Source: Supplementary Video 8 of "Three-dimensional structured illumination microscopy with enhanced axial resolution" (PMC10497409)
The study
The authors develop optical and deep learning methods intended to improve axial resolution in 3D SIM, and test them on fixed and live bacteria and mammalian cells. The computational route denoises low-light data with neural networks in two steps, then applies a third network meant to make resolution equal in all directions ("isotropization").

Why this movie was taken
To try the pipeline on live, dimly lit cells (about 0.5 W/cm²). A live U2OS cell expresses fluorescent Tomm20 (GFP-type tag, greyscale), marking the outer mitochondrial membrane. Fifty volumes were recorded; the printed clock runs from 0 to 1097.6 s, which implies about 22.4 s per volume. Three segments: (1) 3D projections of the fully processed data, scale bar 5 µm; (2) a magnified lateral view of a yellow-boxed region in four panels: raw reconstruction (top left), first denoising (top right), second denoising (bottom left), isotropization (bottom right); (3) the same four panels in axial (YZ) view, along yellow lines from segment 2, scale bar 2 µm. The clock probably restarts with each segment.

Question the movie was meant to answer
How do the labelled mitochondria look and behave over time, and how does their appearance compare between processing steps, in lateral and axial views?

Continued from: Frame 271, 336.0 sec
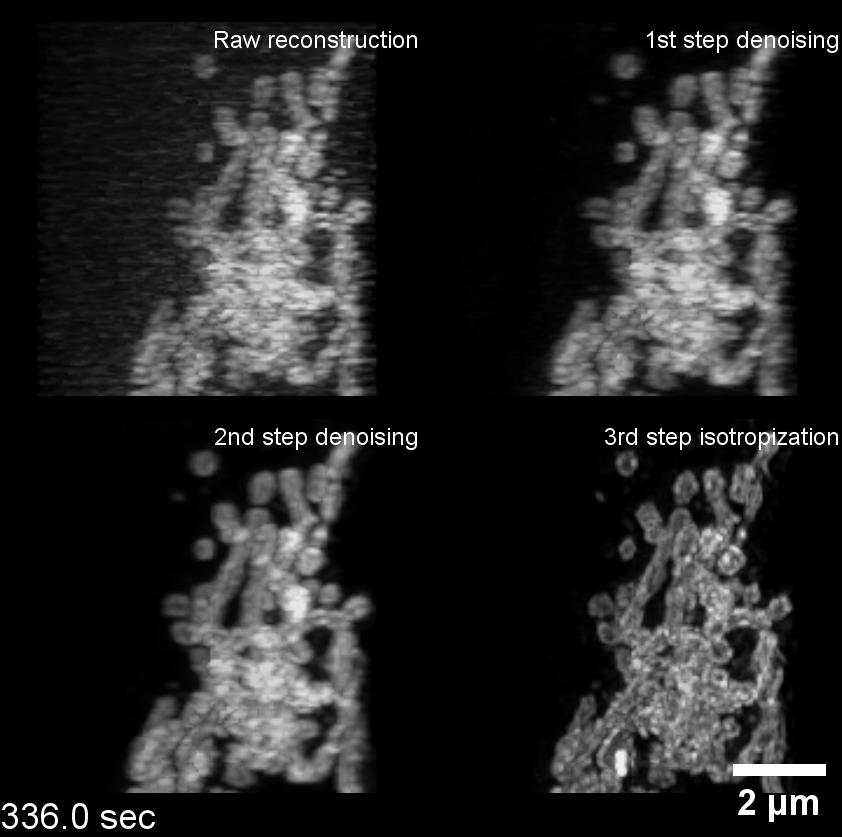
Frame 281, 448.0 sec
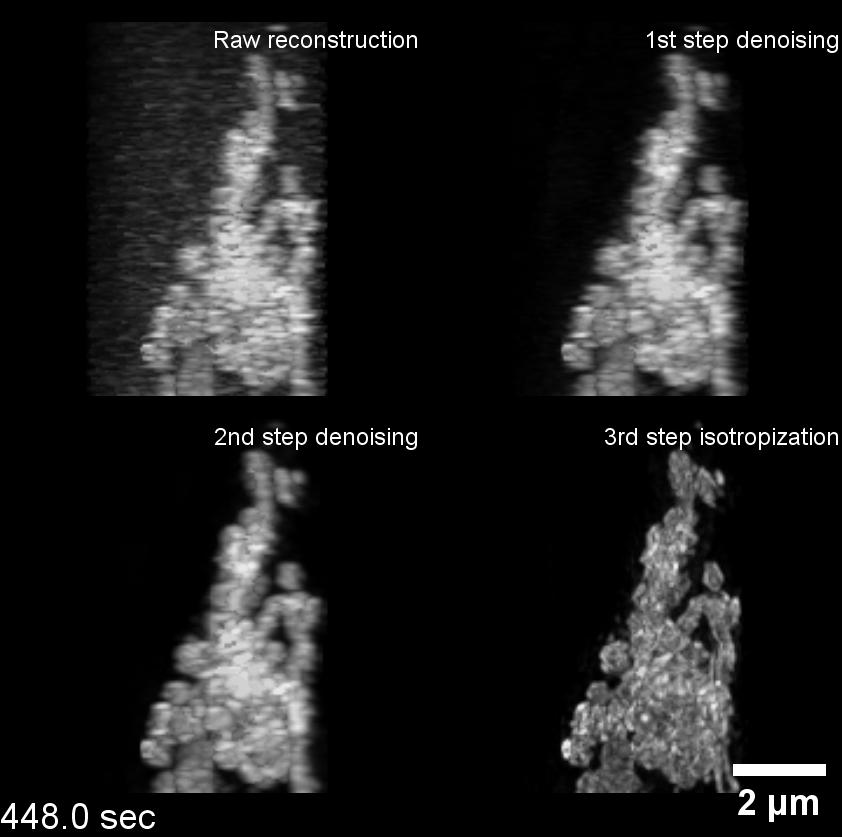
Mitochondria at the sparse end keep re-pairing while the arched tubule beside the crowd holds its form. The arch and the gap beneath it persist through 448.0 s, strengthening the case for one bent mitochondrion. A small sphere ends up stacked above it, but overlap could explain that, and the original side body is no longer distinct.

At the far end, an oval and a rod look hooked together around 358–381 s, while a neighbouring rod meets that rod's base at 380.8 s, separates by 403.2 s, touches again at 425.6 s, then looks compact and apart. Its shortening lies roughly along the turning axis, so rotation alone should not cause it; bending or retraction could, or part may have left the magnified field.

Nearly edge-on, the mitochondria form a wedge, one or two layers thick at the sparse end and several deep in the crowd. That fits a cell margin thinning away from the nucleus, so some apparent clustering is vertical stacking.

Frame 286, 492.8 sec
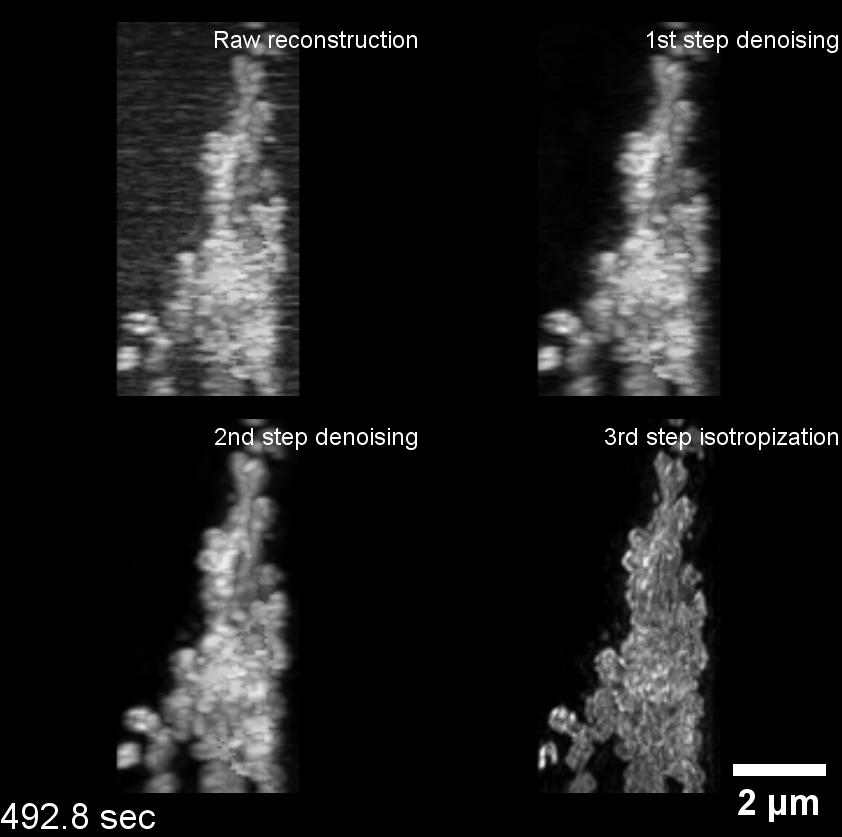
Nearly edge-on, the mitochondria confirm the wedge: they occupy roughly 1.4 µm of depth at the sparse end and about 3 µm in the crowd, with one side fairly flat, probably near the cell base. Away from that side, a bright, block-like body at 470.4 s appears at 492.8 s as two bright mitochondria, one with a hollow outline, set apart from the crowd by a dark gap. Two bodies were already distinguishable against the crowd there at 448.0 s, so two touching organelles that parted is likelier than one that divided, although a newcomer entering the imaged volume could look alike. The outer one seems cut off at the volume's limit, so fission is not established. Both are bright even in the raw reconstruction, so isotropization alone cannot explain this brightness.

At the sparse end, two rods lie side by side at 470.4 s, then give way to a forked shape with a separate sphere beneath, consistent with further re-pairing or overlap. The arch keeps its gap until 470.4 s but cannot be resolved by 492.8 s; foreshortening prevents me from calling this straightening or fusion.

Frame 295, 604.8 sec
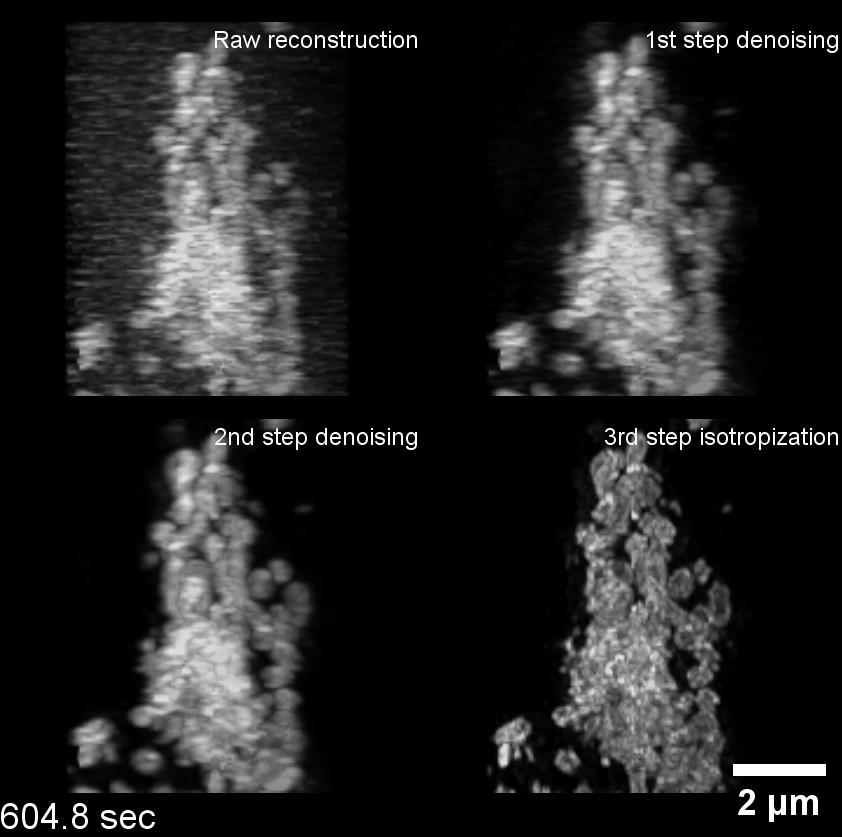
The mitochondria fan out again because the view is turning past edge-on, not because the crowd disperses. Single ovals and spheres that were stacked against the crowd's flat side separate into a loose row by 560.0 s, while the crowd itself stays dense, so much of its earlier compactness was overlap but a real cluster remains. The row's closed outlines, clearest after isotropization, show no swelling.

Within the row, a body jutting sideways at 560.0 s becomes a tilted oval beside two spheres by 582.4 s, probably by swinging or re-pairing, though rotation contributes. At the sparse end, thin rods that seem to cross at 582.4 s give way to rounded bodies at 604.8 s, suggesting passing contact or overlap rather than lasting fusion.

The two bright mitochondria set apart from the crowd close into one lumpy cluster by 560.0 s. That weakens division as the reason they looked separate at 492.8 s, but the volume's limit still cuts them off, so fusion is not shown either.

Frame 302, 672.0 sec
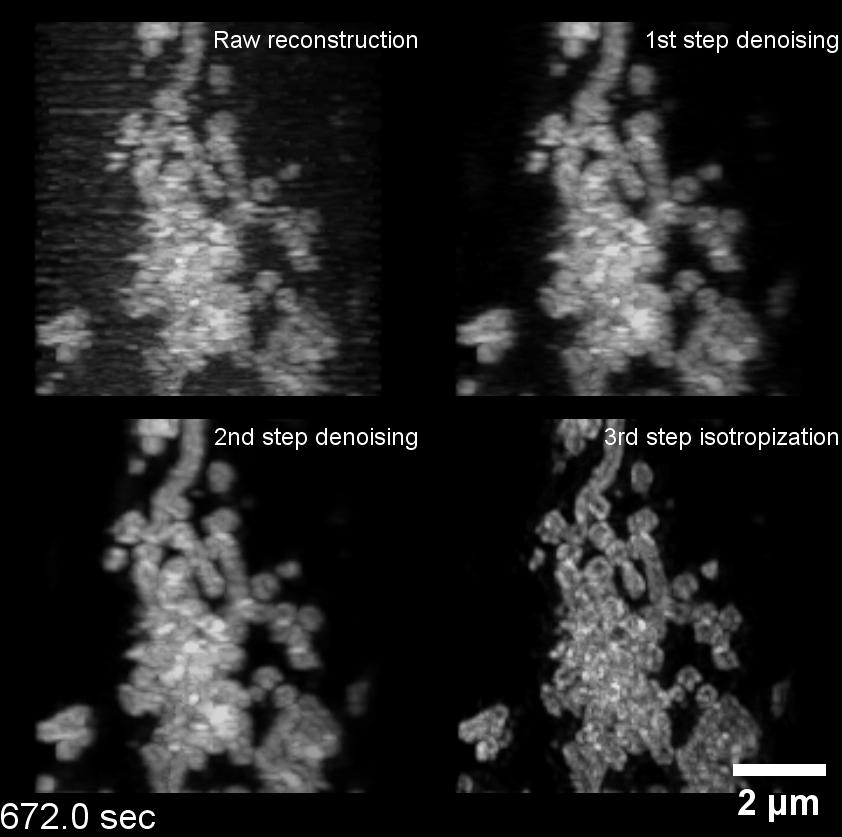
The mitochondria keep re-pairing at the sparse end, while the turning view separates organelles that had been stacked; the wider spread is not dispersal. A continuous tubule about 2 µm long becomes distinct there by 649.6 s, even in the raw reconstruction. It may have been hidden by overlap, so it need not be a new fusion product. It is still S-curved at 672.0 s, and more of its length is exposed as the view turns. An oval rod beside it is no longer there by 672.0 s, and a small sphere lies near its former place. Movement outward is likelier than division, because no constriction was seen.

Along the crowd's flat side, a hooked body at 649.6 s becomes a small cluster of rounded bodies at 672.0 s, again favouring neighbours in contact over one bent mitochondrion. A dark gap now isolates a dense lower lobe, so part of the crowd was a separate group seen in overlap. A faint, smeared body also stands just outside that lobe at 672.0 s, absent one volume earlier; a mitochondrion moving quickly during the scan would look like this. The outlying bright cluster stays lumpy and undivided. Single mitochondria show no obvious swelling.

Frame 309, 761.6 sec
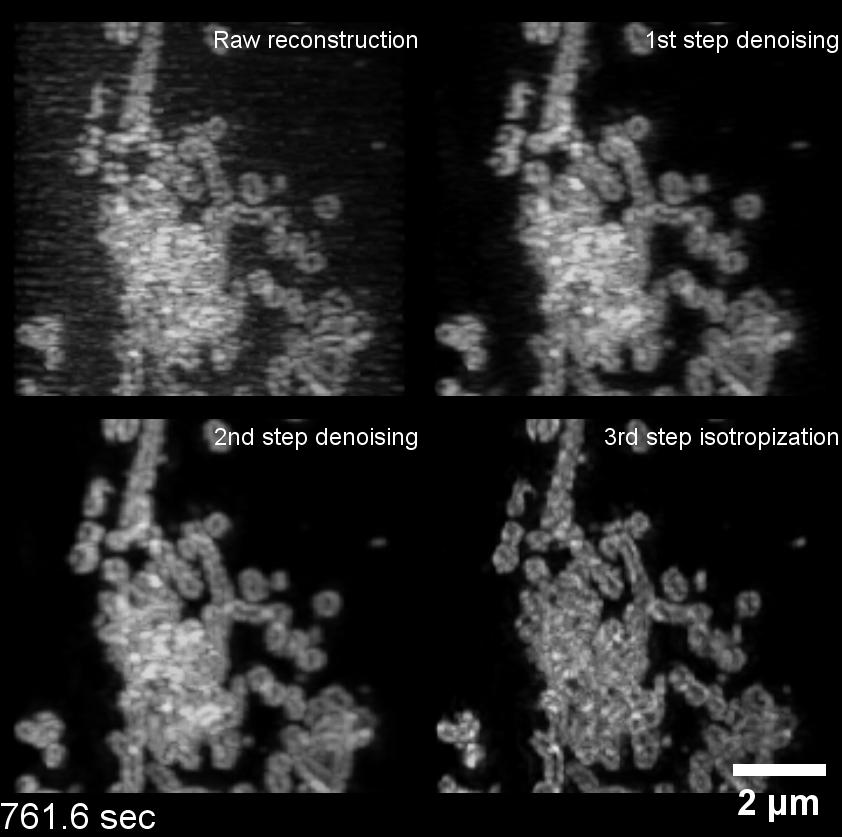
One mitochondrion makes a long directed run past the crowd while its neighbours keep changing contacts and two longer tubules hold together; the view is turning back toward face-on. The smeared body beside the lower lobe at 672.0 s lies about 4 µm further along, level with the armed rod's head, at 694.4 s. In the whole-cell view it is another 3 to 4 µm out at 716.8 s, beyond the magnified field, then stays near the margin through 761.6 s. It is probably the same organelle, running at about 0.15–0.2 µm/s, which suggests microtubule motors; moving during the scan would explain its haze.

The sparse-end tubule straightens by 694.4 s, bends near its base at 716.8 s and is straight again by 761.6 s. Rotation in one direction should not reverse a bend like this, so the tubule probably flexes under changing motor pull or jostling. The rod along the crowd carries a side arm from 694.4 s through 761.6 s, making it a good branch candidate, though a stable contact could look alike. Nearby, an oval about 1 µm long at 739.2 s looks lobed by 761.6 s, and an arch becomes a beaded chain; both fit neighbours in contact better than division.

Hollow Tomm20 outlines return even before isotropization, supporting axial blur as the reason they faded earlier. The lower lobe resolves into separate rings and rods, without obvious swelling.

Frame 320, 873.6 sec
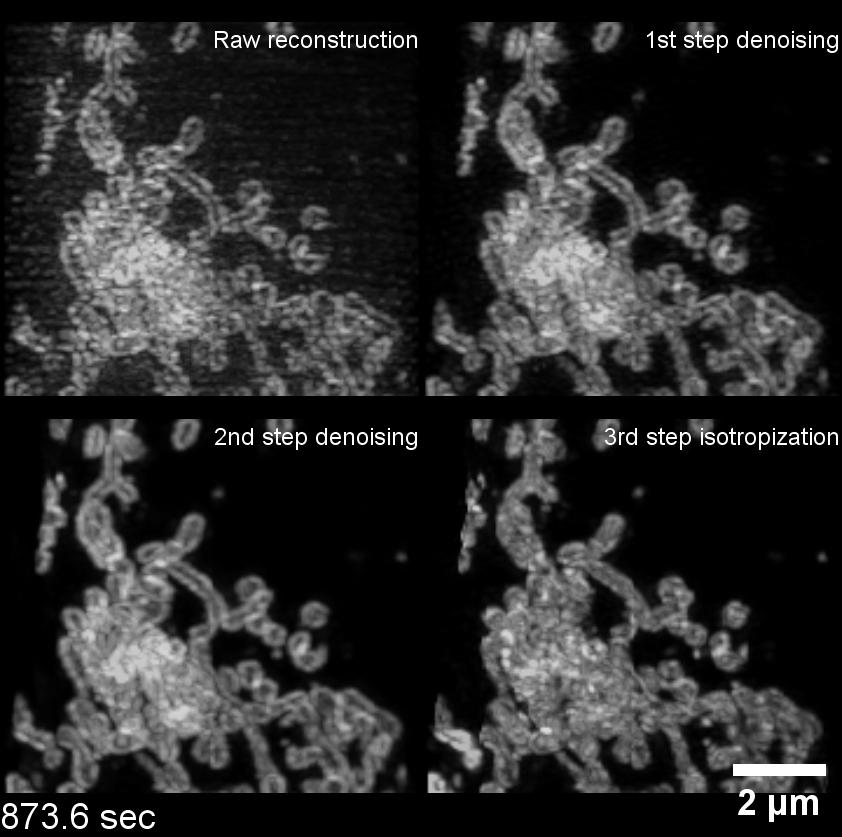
Mitochondria around the crowd shift their contacts while the rod with the side arm keeps its form; part of the spreading comes from the view turning toward face-on. The sparse-end tubule changes most. A side spur appears near its base at 806.4 s, an elongated lower body and a hooked upper rod become distinct by 828.8 s, and by 873.6 s a thin stalk forks above a broad, curved body. This weakens my reading of one flexing tubule: linked or overlapping mitochondria may have looked like one. No narrowing to separation is seen, so division is not established.

The armed rod bows away from the crowd but keeps its arm, strengthening the branch case. One body at the end of the nearby chain stands apart from 806.4 s and looks C-shaped by 873.6 s. It may be a bent mitochondrion or two in contact; stress can produce curled forms in other cells, but one example proves little.

The gap to the lower lobe fills by 851.2 s, probably through overlap and new contacts. Paired membrane outlines sharpen even in the raw reconstruction, without general swelling.

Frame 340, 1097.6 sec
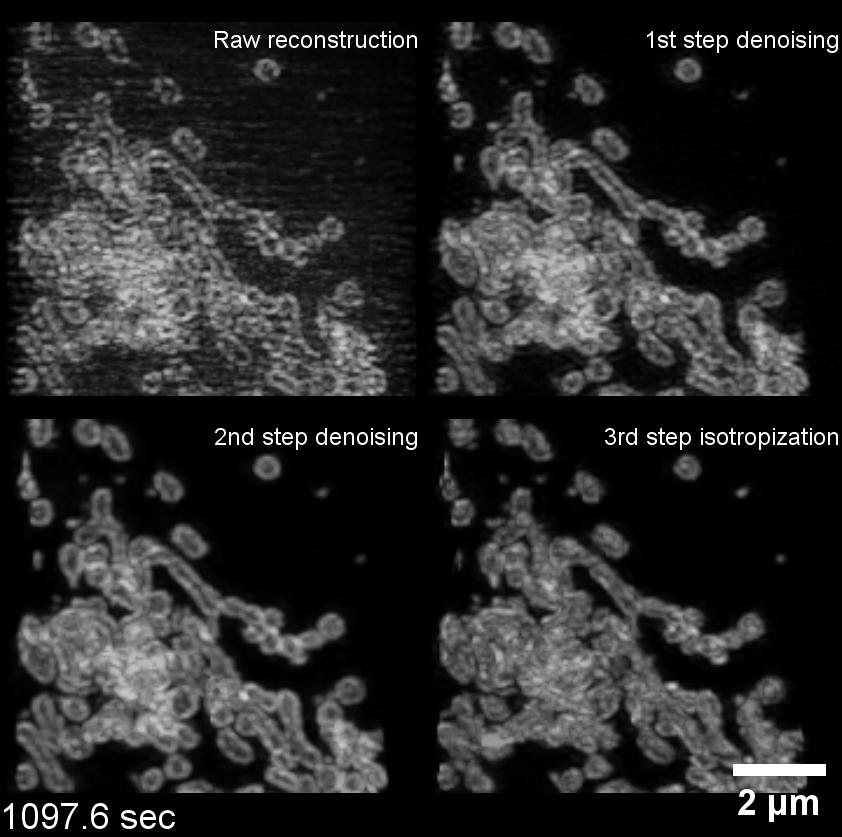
Mitochondria at the sparse end keep reshaping within a volume or two, while contacts beside the crowd come and go. The stalk and broad body seen at 873.6 s give way by 985.6 s to a thin tubule crossing a short rod. The tubule stays long, about 3.5 µm, through 1075.2 s, but by 1097.6 s only a short forked stump remains near the crowd. The whole-cell view of the same volume shows two short bodies near the tubule's former outer end and about 1.5 µm of empty space before the stump, so the shaft did not just slip out of the magnified field. It may have broken, or recoiled away from bodies at its outer end; one such neighbour sat there at 1052.8 s. No break was caught.

The armed rod keeps its Y-junction until at least 1075.2 s, firming up the branch case, although the inner arm then blends into the crowd. An oval at its head, touching at 873.6 s, is free at 896.0 s, touches again at 940.8 and 963.2 s, and is apart by 985.6 s: repeated contact fits better than fission. The C-shaped body resolves into small rounded bodies that rejoin and leave the chain, so it was probably neighbours in contact. After 18 minutes, outlines remain clear, without general swelling.

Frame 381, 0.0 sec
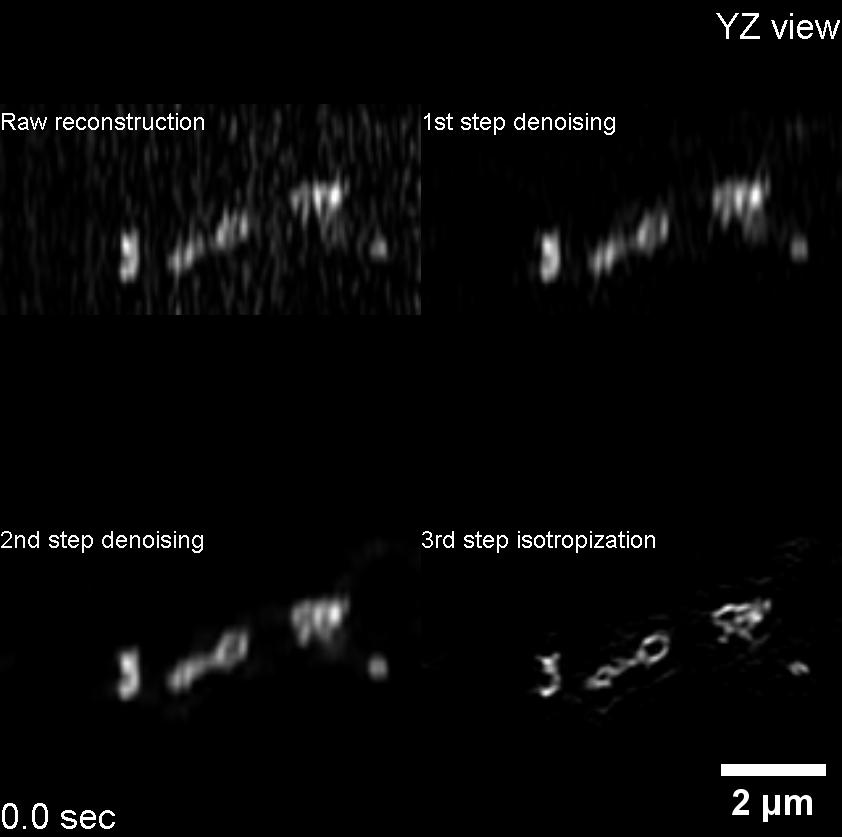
No biological time passes while the field holds at 1097.6 s; the clock then restarts with a side-on section through a few mitochondria as they were at the beginning, so I do not match them to the final branched rod.

In this thin section, isotropized Tomm20 forms a closed ring about 0.5 µm across around an empty interior, with a fainter hollow already visible after the second denoising. That fits outer membrane around an unlabelled matrix, and supports my earlier view that interiors looked filled because of membrane above and below.

The mitochondria span about 2 µm of depth, and a sloping pair shows that neighbours sit at different levels. Isotropization draws a thin link between that pair, while earlier steps show only a blurred bridge, so it could be a constriction, a contact or a network prediction. The open, "3"-shaped outline nearby is a tall, blurred body before that step, and is not evidence of membrane rupture.

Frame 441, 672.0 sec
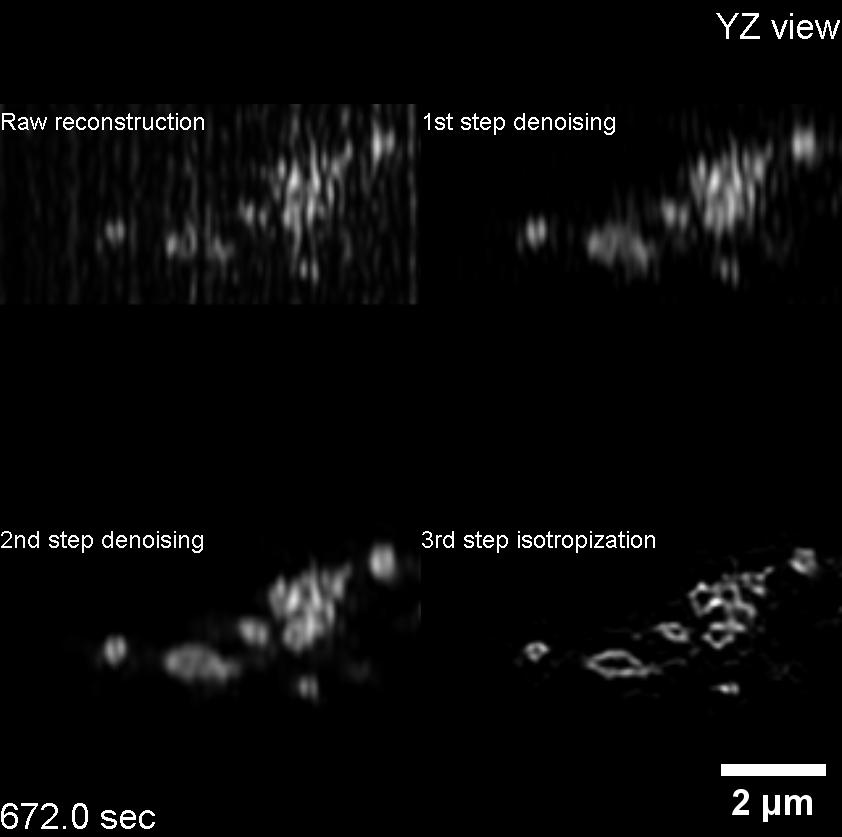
Mitochondria keep entering and leaving this thin section, so each appearance or loss may be an organelle crossing the plane, or the plane itself shifting, rather than fusion or fission. By 112 s a continuous bent tubule, already visible after the second denoising, lies where the sloping pair was. Fusion could explain it, but so could a joined tubule tilting fully into the section. By 224 s only a sphere and a close pair remain, too abrupt a loss for real turnover.

At 560 s a tubule about 2 µm long lies nearly flat; by 672.0 s an oval about 1 µm long occupies its place. Rotation out of plane or retraction is likelier than division, since no constriction is seen.

Beside it, isotropized Tomm20 separates the streaky crowd into several closed outlines at different depths, supporting vertical stacking of individual mitochondria. The second denoising shows some of these hollows at 560 s, so they are not wholly network-drawn. Mitochondria now span nearly 3 µm of depth, rising toward the crowd, consistent with the wedge.

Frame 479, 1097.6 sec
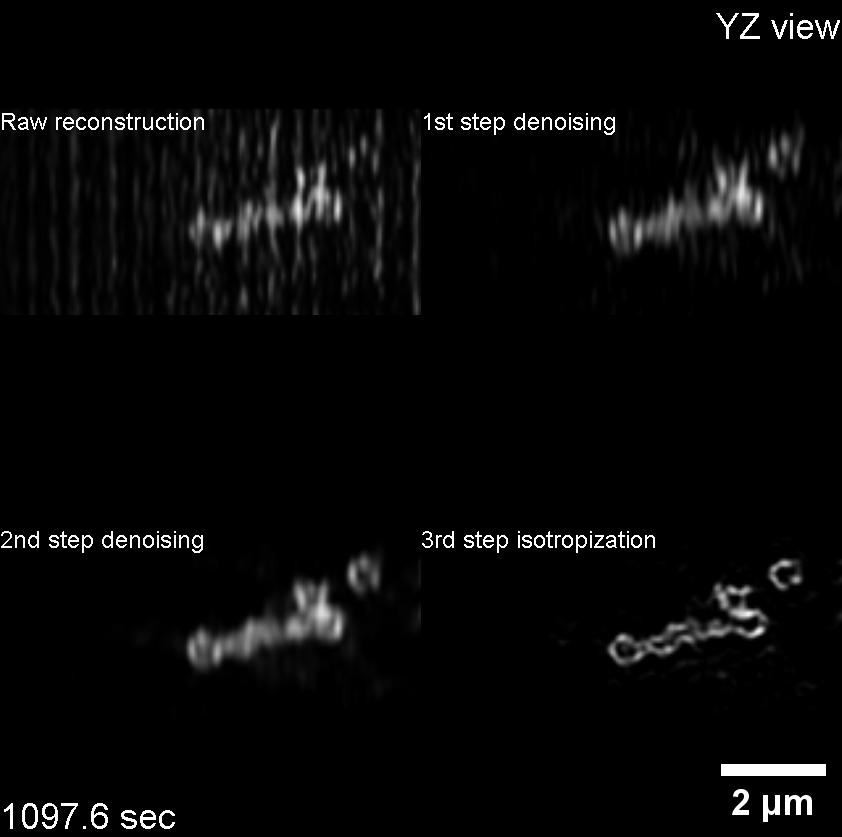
Mitochondria in this section shift between a continuous row and separate beads, without a lasting trend toward fusion or fragmentation. A nearly flat tubule about 2 µm long lies beside the crowd at 739.2 and 806.4 s, but by 873.6 s an oval and a cluster of rings replace it, probably because it left the plane. A sloping chain at 940.8 s includes two clearly separate rings at 1030.4 s, then reads as one beaded, 3 µm profile at 1097.6 s. End-to-end fusion is possible, but so are touching neighbours or one tubule that had been weaving through the section. The second denoising also shows the row joined, so isotropization did not invent the link, though its fine waists may be predicted.

The outlying ring's gap is weaker before isotropization, so it is not evidence of rupture. The small bodies beneath the crowd leave, yet the slope toward it persists, supporting the wedge. Tomm20 outlines stay hollow, without obvious swelling.

